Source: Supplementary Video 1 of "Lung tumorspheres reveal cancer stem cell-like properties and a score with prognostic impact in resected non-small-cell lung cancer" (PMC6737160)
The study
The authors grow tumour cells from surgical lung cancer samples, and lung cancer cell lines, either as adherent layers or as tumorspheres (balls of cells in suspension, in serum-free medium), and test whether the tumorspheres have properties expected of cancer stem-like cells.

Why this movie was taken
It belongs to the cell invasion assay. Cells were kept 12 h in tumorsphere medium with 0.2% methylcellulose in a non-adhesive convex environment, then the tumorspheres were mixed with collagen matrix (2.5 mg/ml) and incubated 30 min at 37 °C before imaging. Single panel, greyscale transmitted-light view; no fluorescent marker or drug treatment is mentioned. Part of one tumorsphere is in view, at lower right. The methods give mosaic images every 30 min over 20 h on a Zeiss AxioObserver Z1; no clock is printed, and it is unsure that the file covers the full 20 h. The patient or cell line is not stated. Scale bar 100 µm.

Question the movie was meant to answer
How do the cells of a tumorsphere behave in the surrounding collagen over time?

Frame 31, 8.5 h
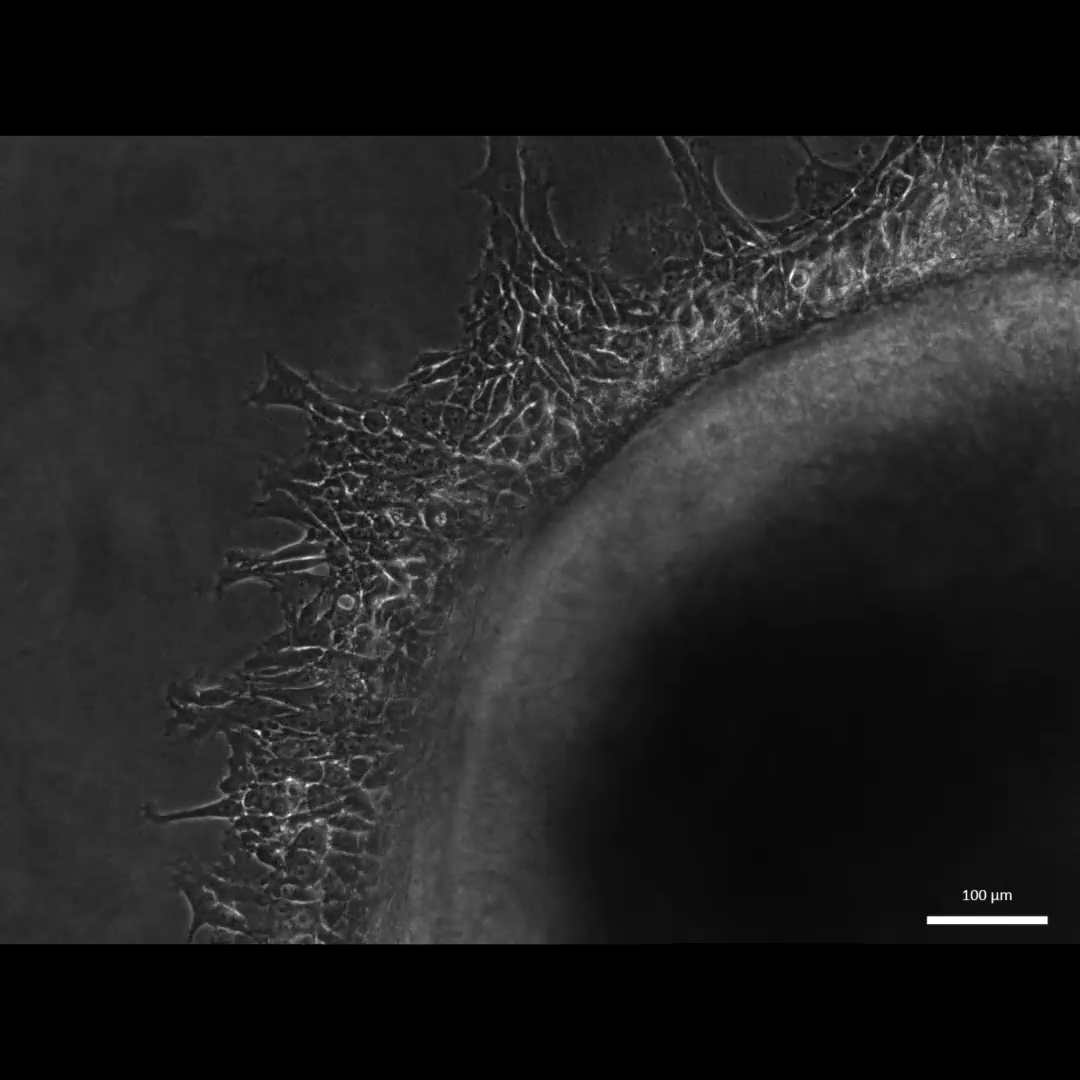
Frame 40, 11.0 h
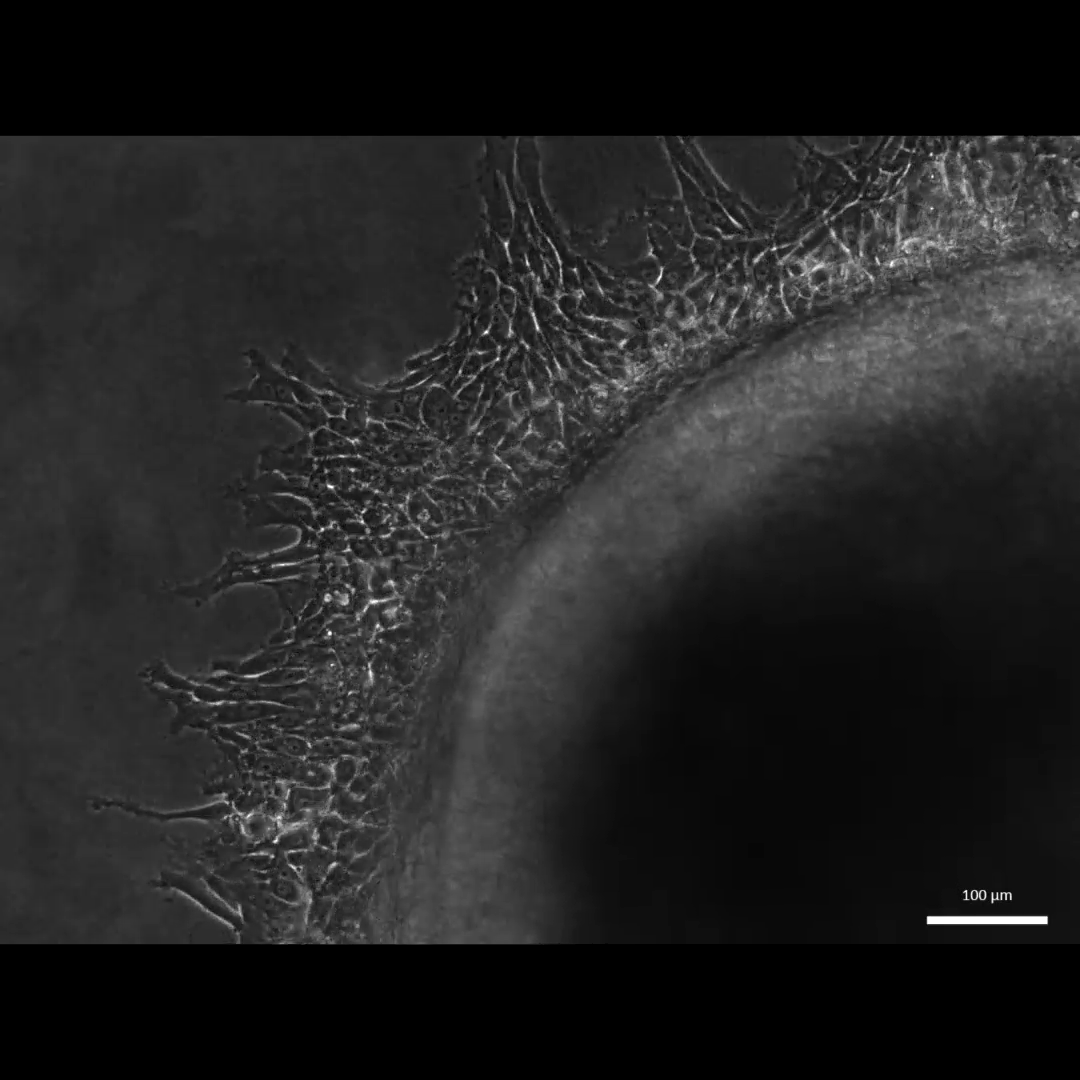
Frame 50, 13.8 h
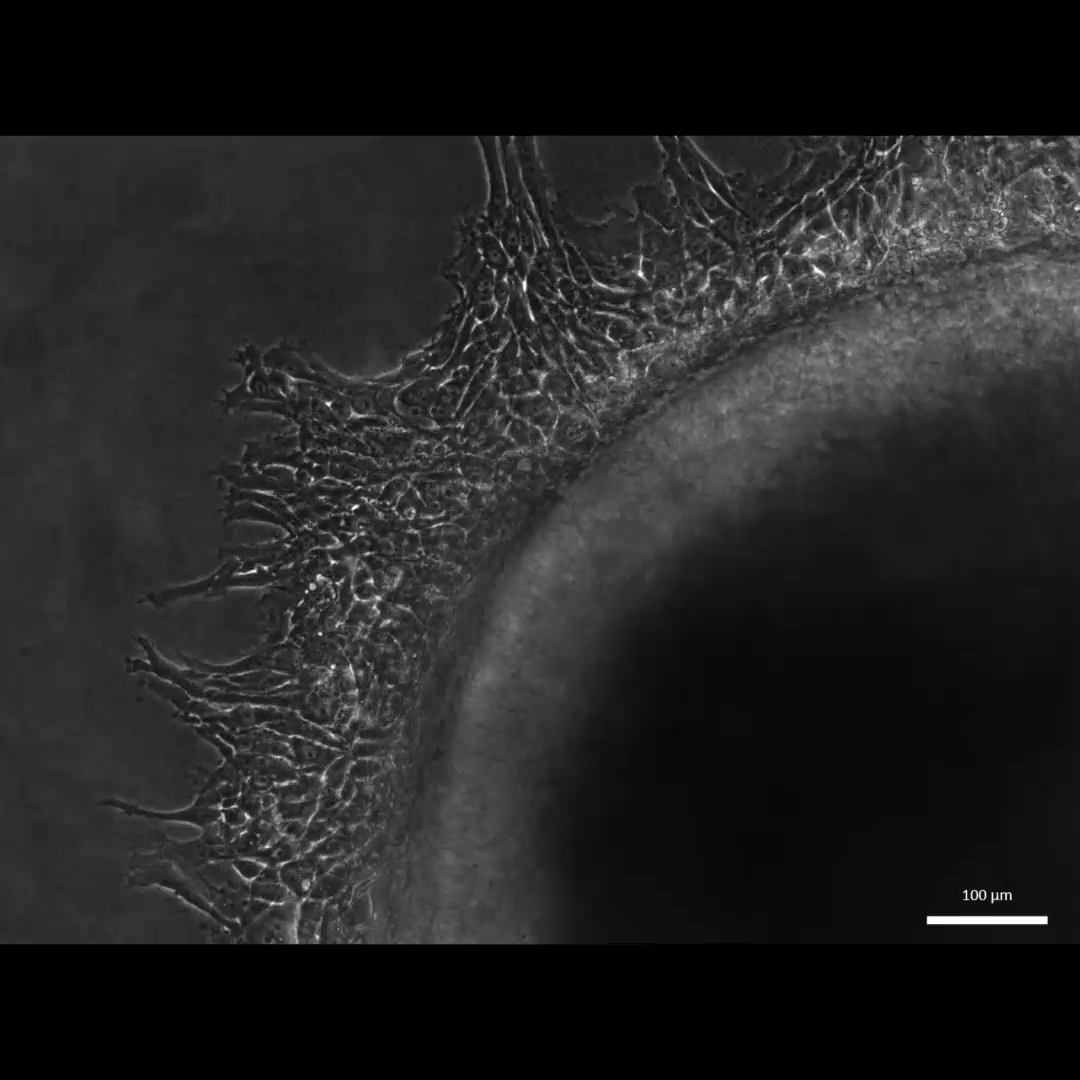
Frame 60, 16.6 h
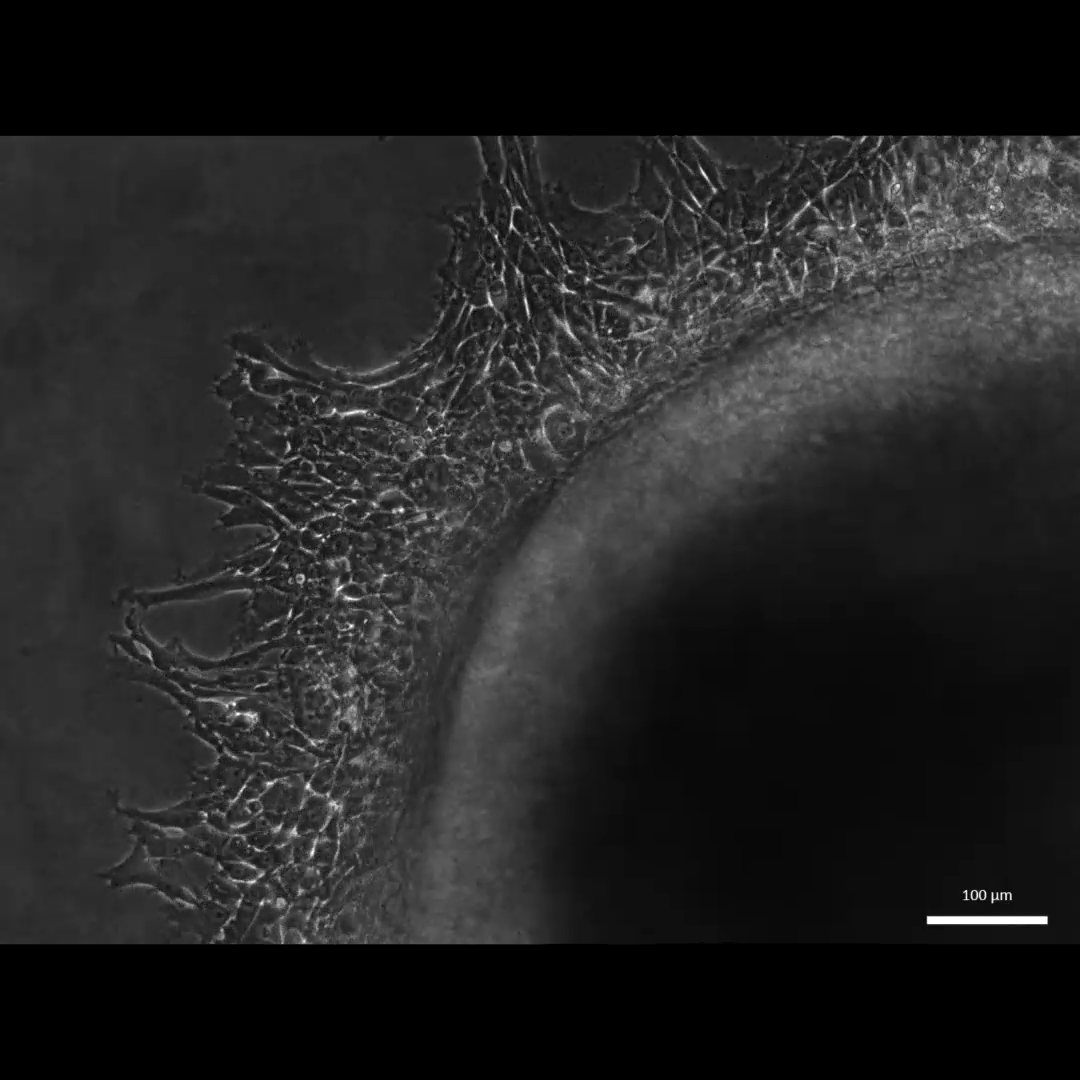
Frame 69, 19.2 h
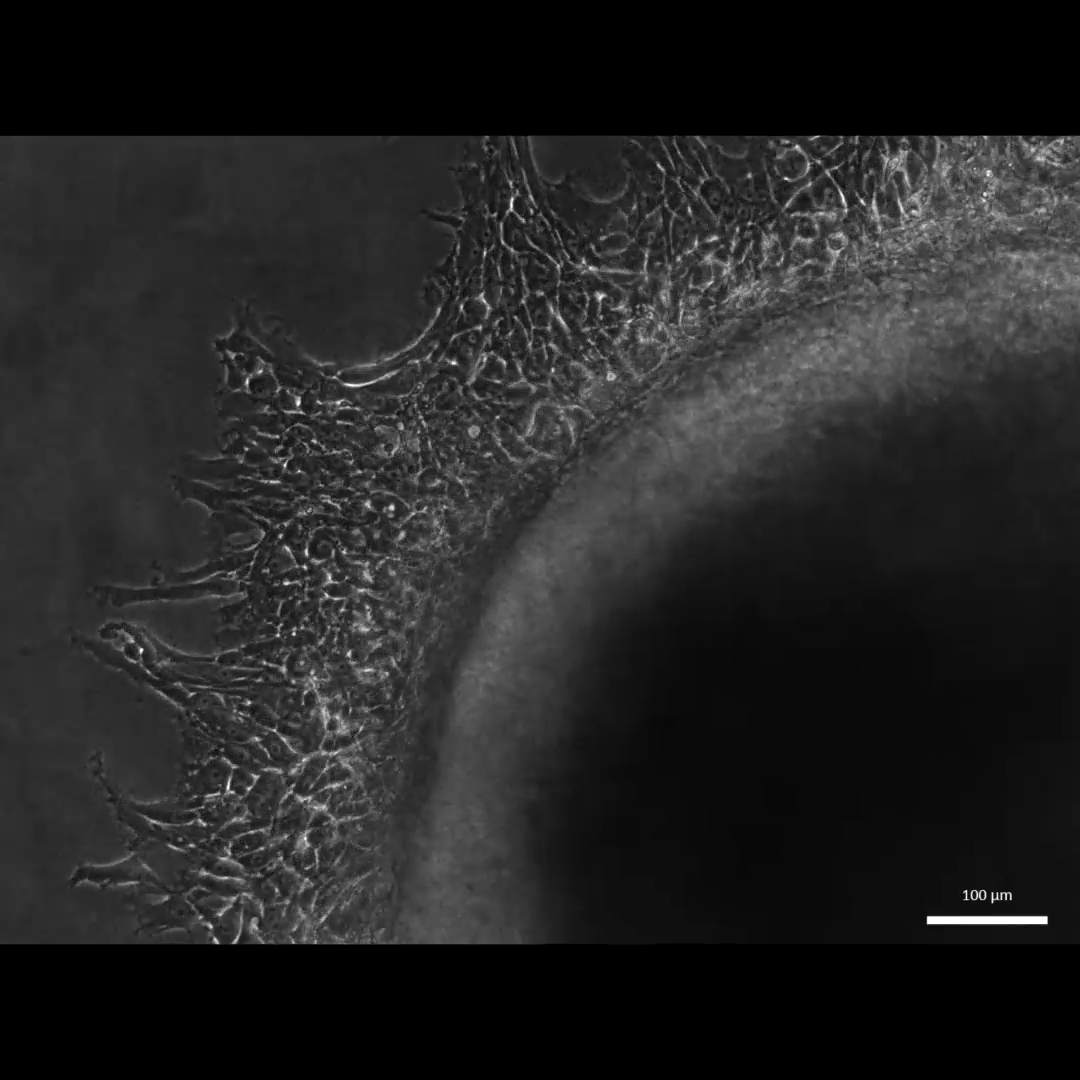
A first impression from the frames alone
Cells line a smooth concave margin, parallel to the edge rather than pointing outward. Frames: from about 7 h the bay edge is a smooth arc. By about 16-20 h several bright elongated cells lie along and just inside it, roughly perpendicular to the direction in which most of the fringe invades. Both ends sit on strands, and the notes put the advance of the bay's deepest edge at only about 20 µm. Knowledge: actomyosin cables form arcs between anchors in other epithelia. Inference: invading tumour cells may build a supracellular cable that restrains the front between leaders. That would make the bay a held region and not just one lacking a leader.

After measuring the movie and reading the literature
Tumour cells line a smooth inward-curved edge
In one of three inward bays at the edge of one lung tumour-cell ball, the cells lie along a smooth curved margin, but the tissue there keeps moving outward, and nothing in the movie shows a cable holding it back.

No test of the proposed cause can be run here: there is no myosin or actin signal, no cut, no contractility block and no depth information. What follows is shape, orientation and motion in one tumorsphere.

Between the shoulder strand and the tall outgrowth, the margin forms a smooth concave arc with long cells lying along it. The file holds 31 distinct images, and the stage is steady. At 17-29 µm inside the edge, clear of the optical halo, alignment with the margin rises from 0.12 at frame 1 to 0.92 at frame 60, while the rest of the fringe never exceeds 0.28. The rise is not seen at every depth: close to the edge and deeper in, alignment was already about 0.8 at frame 1. The bay was concave from the start, and its circle-fit roughness hardly changes. Cells are oblique, not perpendicular, to the sphere radius. Only 1 of 3 bays shows these rows clearly; a second wide bay keeps radial cells and a third is mixed.

A held bay is not shown. Its base advances 32-38 µm from frame 28 to 72, at the low end of a range that overlaps other sectors at 38-88 µm. The tissue inside moves about 4 px (3 µm) per image, along the local margin towards the shoulder strand, and mainly outward with respect to the sphere. Motion is less than half as fast at the right end, so that half lengthens. Two findings speak the other way: the margin rows may move more slowly than cells 28 px in, as a restraining edge might, and the left half converges on a slow tip, so stretch does not explain it.

The best account is a cohesive sheet under ordinary tension between two outgrowths. Tension is inferred. A cable may be present, since concave epithelial edges carry actomyosin cables and edge-parallel forces (the nearest paper opened; also), but there the cable moves concave edges forward and restrains protruding tips. Stretched cells parallel to concave interfaces are also known in bone-cell tissue. The source paper's own flat cultures show similar arcs, and the single-plane fringe and short working distance leave movement near the glass open.

The paper cites the video only as evidence of invasion. A fibrosarcoma spheroid study reports radial alignment at the periphery, so what is left as new is the setting of one edge-parallel bay. Several supplementary figures were not opened.

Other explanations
1. Actomyosin cable that restrains the bay (the reader's reading), about 12%. For: few protrusions on the arc; low-end advance; edge rows may move more slowly than cells 28 px in. Against: advance overlaps other bay bases, tissue moves outward, and in epithelia cables advance concave edges while restraining tips. 
2. A cable is present but does not restrain, about 20%, compatible with the best explanation. Untested.
3. Orientation simply follows cell movement along the local margin towards the shoulder strand, about 20%. For: motion in bay. Against: motion is mainly outward with respect to the sphere, and orientation is also strong to the right where motion is slower. Not separable here.
4. Collagen fibres guiding cells between strands, about 10%. Fibres not visible; untested.
5. Spreading on glass or a gel boundary (a setting that can coexist with any of these), perhaps 50%. For: thin single-plane fringe, 0.21 mm working distance, arcs in flat culture. Against: stated collagen embedding; no z data.
6. Artefact, under 5%: halo, drift and repeated frames checked.

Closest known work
Nearest opened: PMC4510701 (passages): concave MDCK gap edges carry continuous actomyosin cables, edge-parallel adhesions and force dipoles. Same: concave margin with edge-parallel organisation. Differs: stained and force-measured flat epithelium, and concave edges advance fastest.
PMC3350529 (passages): stretched cells, actin and collagen parallel to concave interfaces of bone-cell tissue; rigid pores.
PMC12527913 (passages): edge-parallel microtubules and purse-string movement at concave wound edges.
PMC10482382 (passages): actin cables at concave MDCK fronts.
PMC6110746 (passages): peripheral actin cables break where leaders form.
PMC4791242 (passages): fibrosarcoma spheroid in collagen with radially aligned peripheral cells; no tangential bays in the passages read.
PMC4309897 (abstract only): cable-driven closure over non-adherent gaps.
Left as new: only the setting, one bay in a lung tumorsphere fringe described as collagen-embedded.

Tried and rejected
My first report called the bay motion sideways and said deeper cells move equally with the edge. Narrowed: motion is along the local margin but mainly outward from the sphere, and the kymographs suggest a slower edge row. A first advance measurement returned zeros from a mask leak, redone in a check. Whole-field gel shifts of 3-6 px were not confirmed stepwise. Automatic bay detection included inner mask leaks, ignored, and missed the main bay, whose values come from a check with a different window; the three-bay comparison is therefore approximate.

